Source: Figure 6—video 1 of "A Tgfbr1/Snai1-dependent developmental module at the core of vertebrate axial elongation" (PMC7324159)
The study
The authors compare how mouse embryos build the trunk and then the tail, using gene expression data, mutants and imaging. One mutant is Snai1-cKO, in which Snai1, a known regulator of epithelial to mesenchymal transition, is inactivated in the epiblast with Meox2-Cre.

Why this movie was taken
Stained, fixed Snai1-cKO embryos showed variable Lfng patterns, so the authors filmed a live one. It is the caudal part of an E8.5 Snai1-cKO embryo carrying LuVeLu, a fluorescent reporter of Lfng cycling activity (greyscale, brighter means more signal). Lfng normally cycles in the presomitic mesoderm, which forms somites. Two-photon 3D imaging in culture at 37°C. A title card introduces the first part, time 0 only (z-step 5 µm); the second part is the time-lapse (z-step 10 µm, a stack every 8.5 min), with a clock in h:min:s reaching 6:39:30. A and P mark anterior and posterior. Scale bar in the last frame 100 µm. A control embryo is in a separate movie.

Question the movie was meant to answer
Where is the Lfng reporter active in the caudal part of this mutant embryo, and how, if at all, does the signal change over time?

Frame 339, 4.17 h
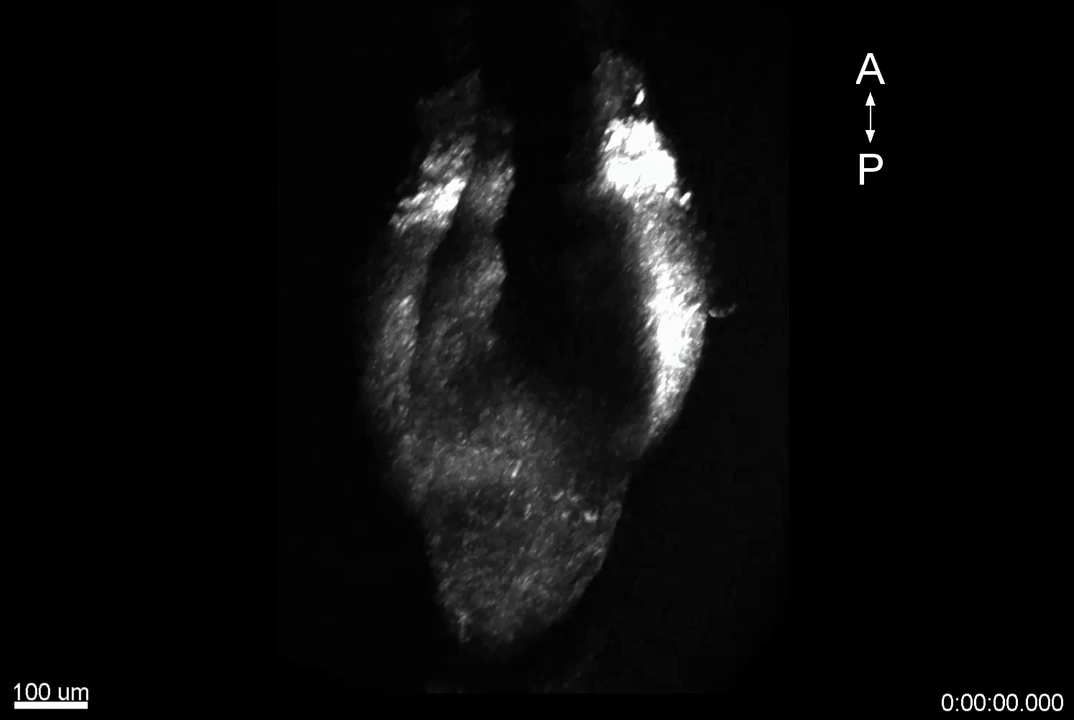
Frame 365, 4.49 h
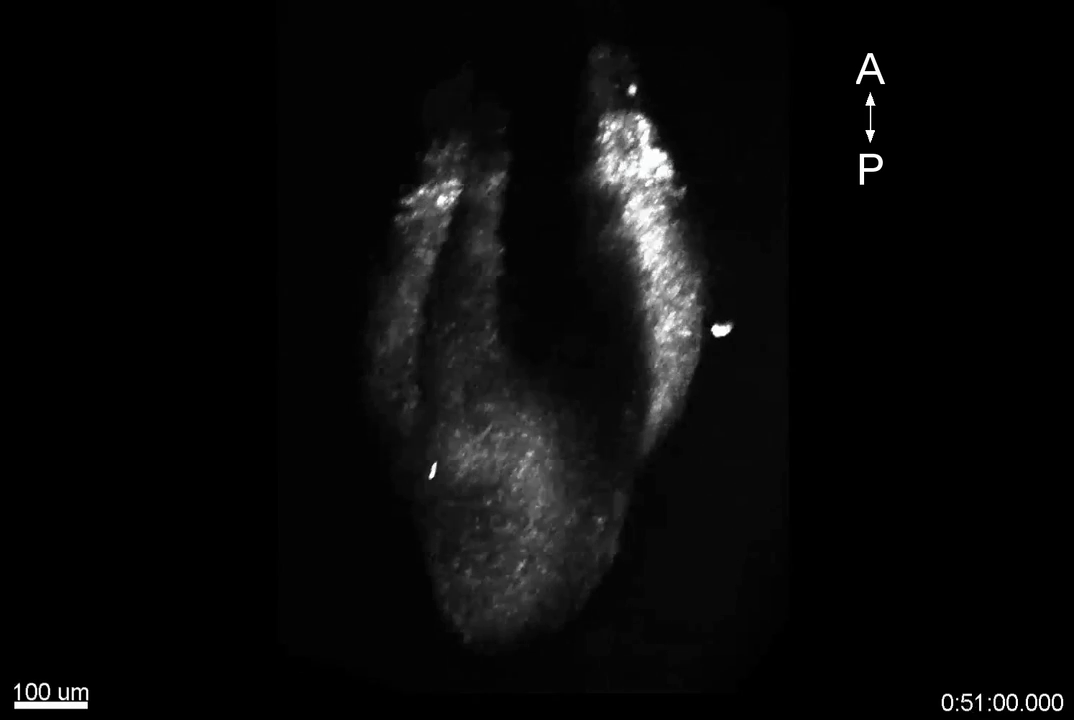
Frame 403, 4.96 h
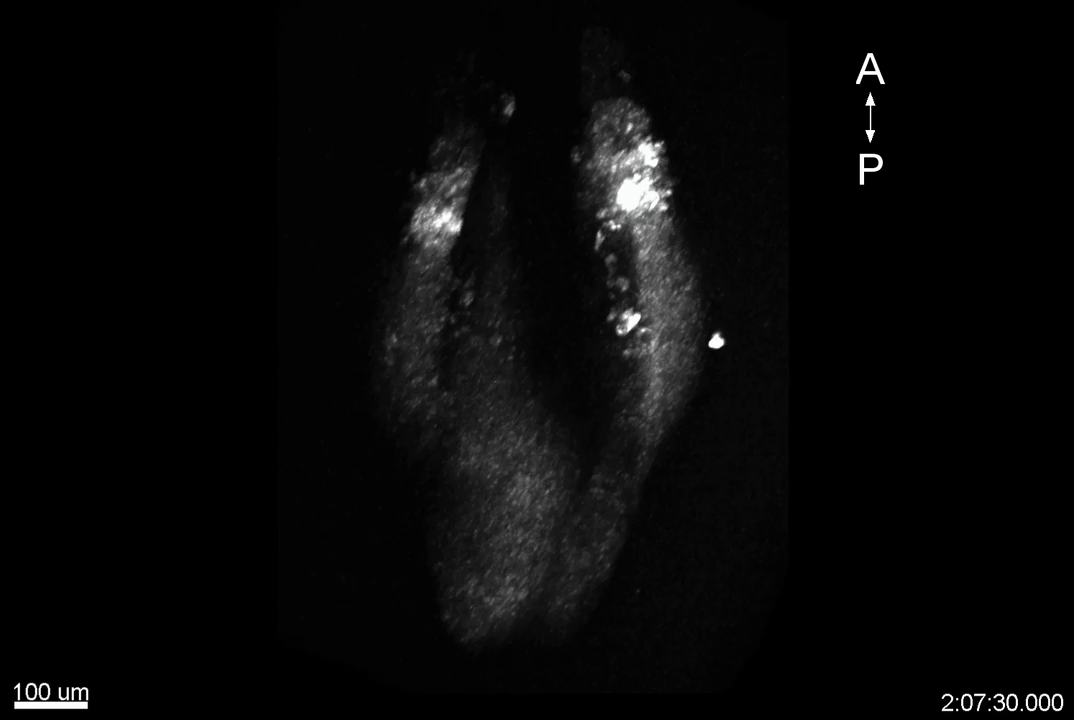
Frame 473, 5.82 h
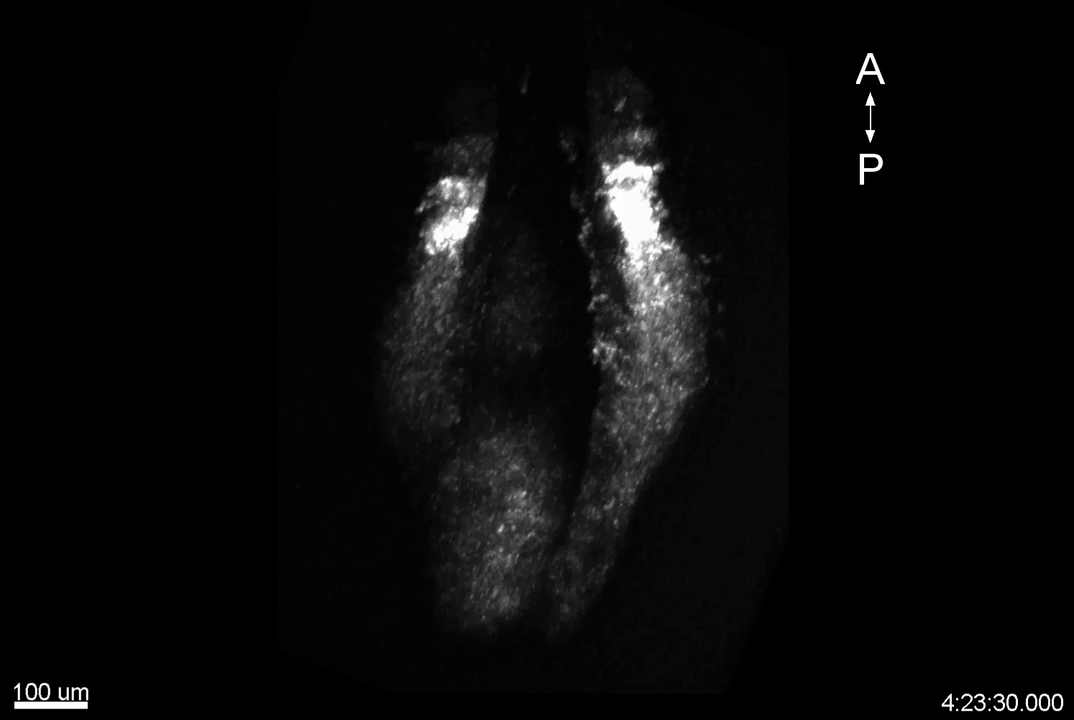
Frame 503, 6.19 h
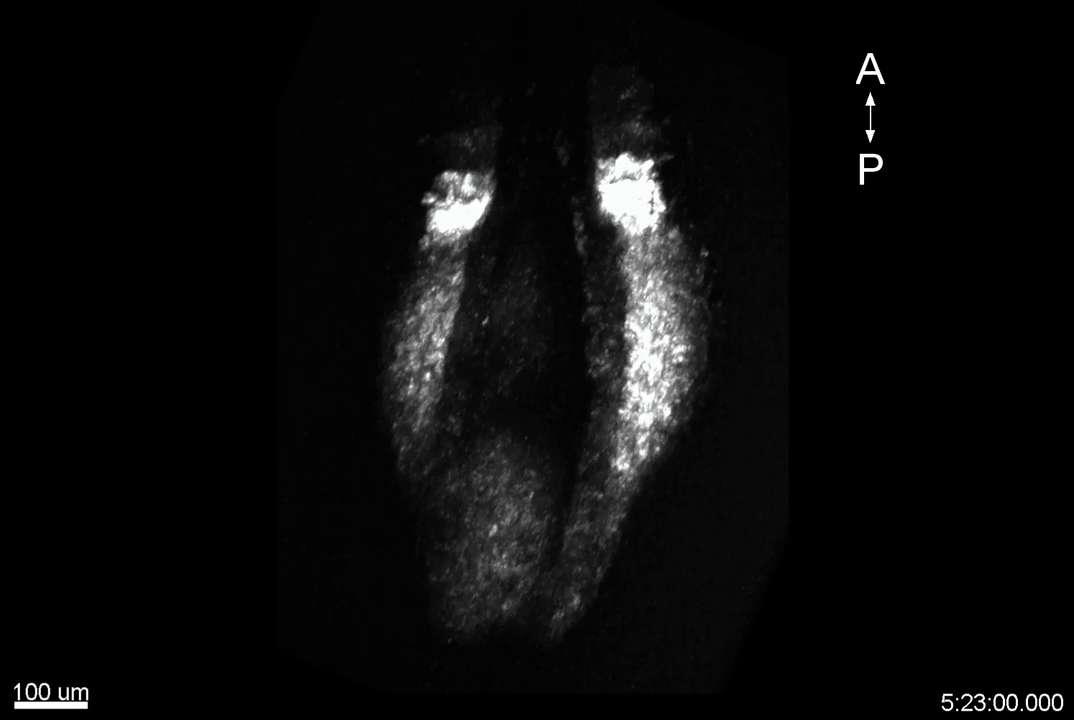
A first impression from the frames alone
Caudal bulge keeps Lfng reporter on without joining the clock waves. Seen: scattered and diffuse LuVeLu signal persists in the bulge throughout. It rises slightly to about 0:55, dips near 2:30, partly recovers by about 3:40, then declines while both columns brighten strongly for a third wave. No front crosses it. Known: normal LuVeLu waves start posteriorly and pass forward through mesoderm. Inference: these are probably retained epiblast cells that began a mesodermal programme, including Lfng transcription, without a synchronised clock. They could instead cycle out of step with each other, so that their average looks flat. The opposite late trends argue against whole-field bleaching or poor health, though tilt or local depth could contribute.

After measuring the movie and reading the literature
Mutant bulge's weak clock signal, already reported
In one filmed Snai1-mutant mouse embryo, the abnormal bulge at the rear keeps a weak segmentation-clock reporter on with a shallow pulse and partial recovery, which the authors already plotted as cycling, and whether it later really falls out of step with the mesoderm cannot be told from this film.

Snai1 helps cells leave the epiblast. In this mutant, tissue that should become tail bud stays behind as a bulge, and the question is whether Lfng there keeps time with the mesoderm. The tests that would settle it, single-cell traces corrected for depth in several mutants, cannot be run: there is one mutant film, shown as a projection.

The reporter is on in the bulge throughout. Its mean rises from 51 to 61, falls to 35 near 2.7 h, recovers to 44-48 and ends at 34. Counted region by region, only 8 of 18 fixed and 6 of 18 tissue-following regions show two humps, against 1 of 15 in the control midline. So there is more modulation than in the control, but it is patchy.

The claim that no front crosses the bulge fares badly for the first hump. Where a peak could be dated, it came later towards the back (Spearman 0.86 over 12 regions fixed, 0.83 over 13 moving), faster than tissue drift. The p values are optimistic because regions are correlated. The second hump has no significant order, so repeated backward waves are not established either.

The claim that the bulge declines while the columns brighten also shrinks. Late fall is seen in 15 of 18 fixed but 11 of 18 tissue-following regions. It is strongest on the right side, by the opening groove; two core regions show none or the reverse (r = -0.02, +0.58), and several left-edge regions rise with the columns. Changing geometry is therefore a serious rival. Meanwhile a strip inside the original caudal outline joins the third brightening at 8 of 8 positions. Bleaching of the whole field is excluded late, because the columns brighten.

The paper covers most of this. It plots the two peaks and the fall, reports backward waves, and concludes that progenitors are trapped part-way to mesoderm. Lfng RNA in the outer layer, disorganised laminin, Cdh2, stray Tbx6 cells and T/Sox2 cells confined to the epithelium support that identity. The reader's identity for the cells is thus the paper's own; lack of a synchronised clock is untested.

The nearest other paper opened found this reporter only in streak and mesoderm of the gastrula and called epiblast oscillation unreported in mouse. What remains new is small: a missing third pulse that the paper plots but does not discuss, in one embryo.

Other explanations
1. Geometry: groove opening, tilt, retreating edges; about 40% as the main cause of trough and late fall. For: timing; late fall drops from 15 to 11 of 18 when regions follow drift; core regions do not oppose the columns. Against: the authors' 3D spot gives the same trace, though nothing read shows that it followed the tissue.
2. Constant, non-cycling Lfng (first reader's main inference): about 25%, overlapping with 1. For: 10 to 12 of 18 regions lack two humps. Against: first-hump order, bootstrap, variable fixed stains.
3. Cells cycling out of phase: untestable here.
4. Bright bulge cells are only underlying mesoderm: about 15%. Mesenchyme is Tbx6/Msgn1 positive, but the Lfng section places signal in the outer layer. Left-edge regions that follow the columns may be spill or overlap from the left column.
5. Whole-field bleaching or ill health: rejected late, since columns brighten; local decline not excluded.

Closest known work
PMC7324159 (source, opened): same embryo, ectopic signal, two peaks, late fall and trapped-progenitor reading. Differs: it calls this cycling with anterior-to-posterior waves; my re-measurement supports the order for the first hump only.
PMC9340547 (opened in passages) is the nearest other paper: LuVeLu in gastrulating mouse, confined to streak and mesoderm, with a pulse then waves, and a statement that epiblast oscillation is unreported in mouse gastrula. Same reporter; no Snai1 mutant or bulge.
PMC2650704 and PMC6078331 (abstract openings only): Snai1 epiblast deletion; Myc, progenitors and clock. No match seen.
Left as new: only the undiscussed lack of a third pulse and the right strip's late brightening, both in one embryo.

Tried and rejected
- Spliced or repeated stacks: none beyond normal video repeats.
- Tissue drift as cause of the first-hump lag: too slow.
- My earlier reading that the lag disappears when regions move: withdrawn for the first hump after the count; still true for the second.
- My earlier reading that the whole median and left lobe stays out of the third wave: withdrawn; left-edge regions follow the columns.
- Order of third-wave onset in the right strip: not ordered; column saturates.
- First phase-correlation script failed, replaced; its tracks slip in fast-changing columns and are not used there.
- Not possible here: 3D depth or tilt correction, single-cell traces, a second mutant.

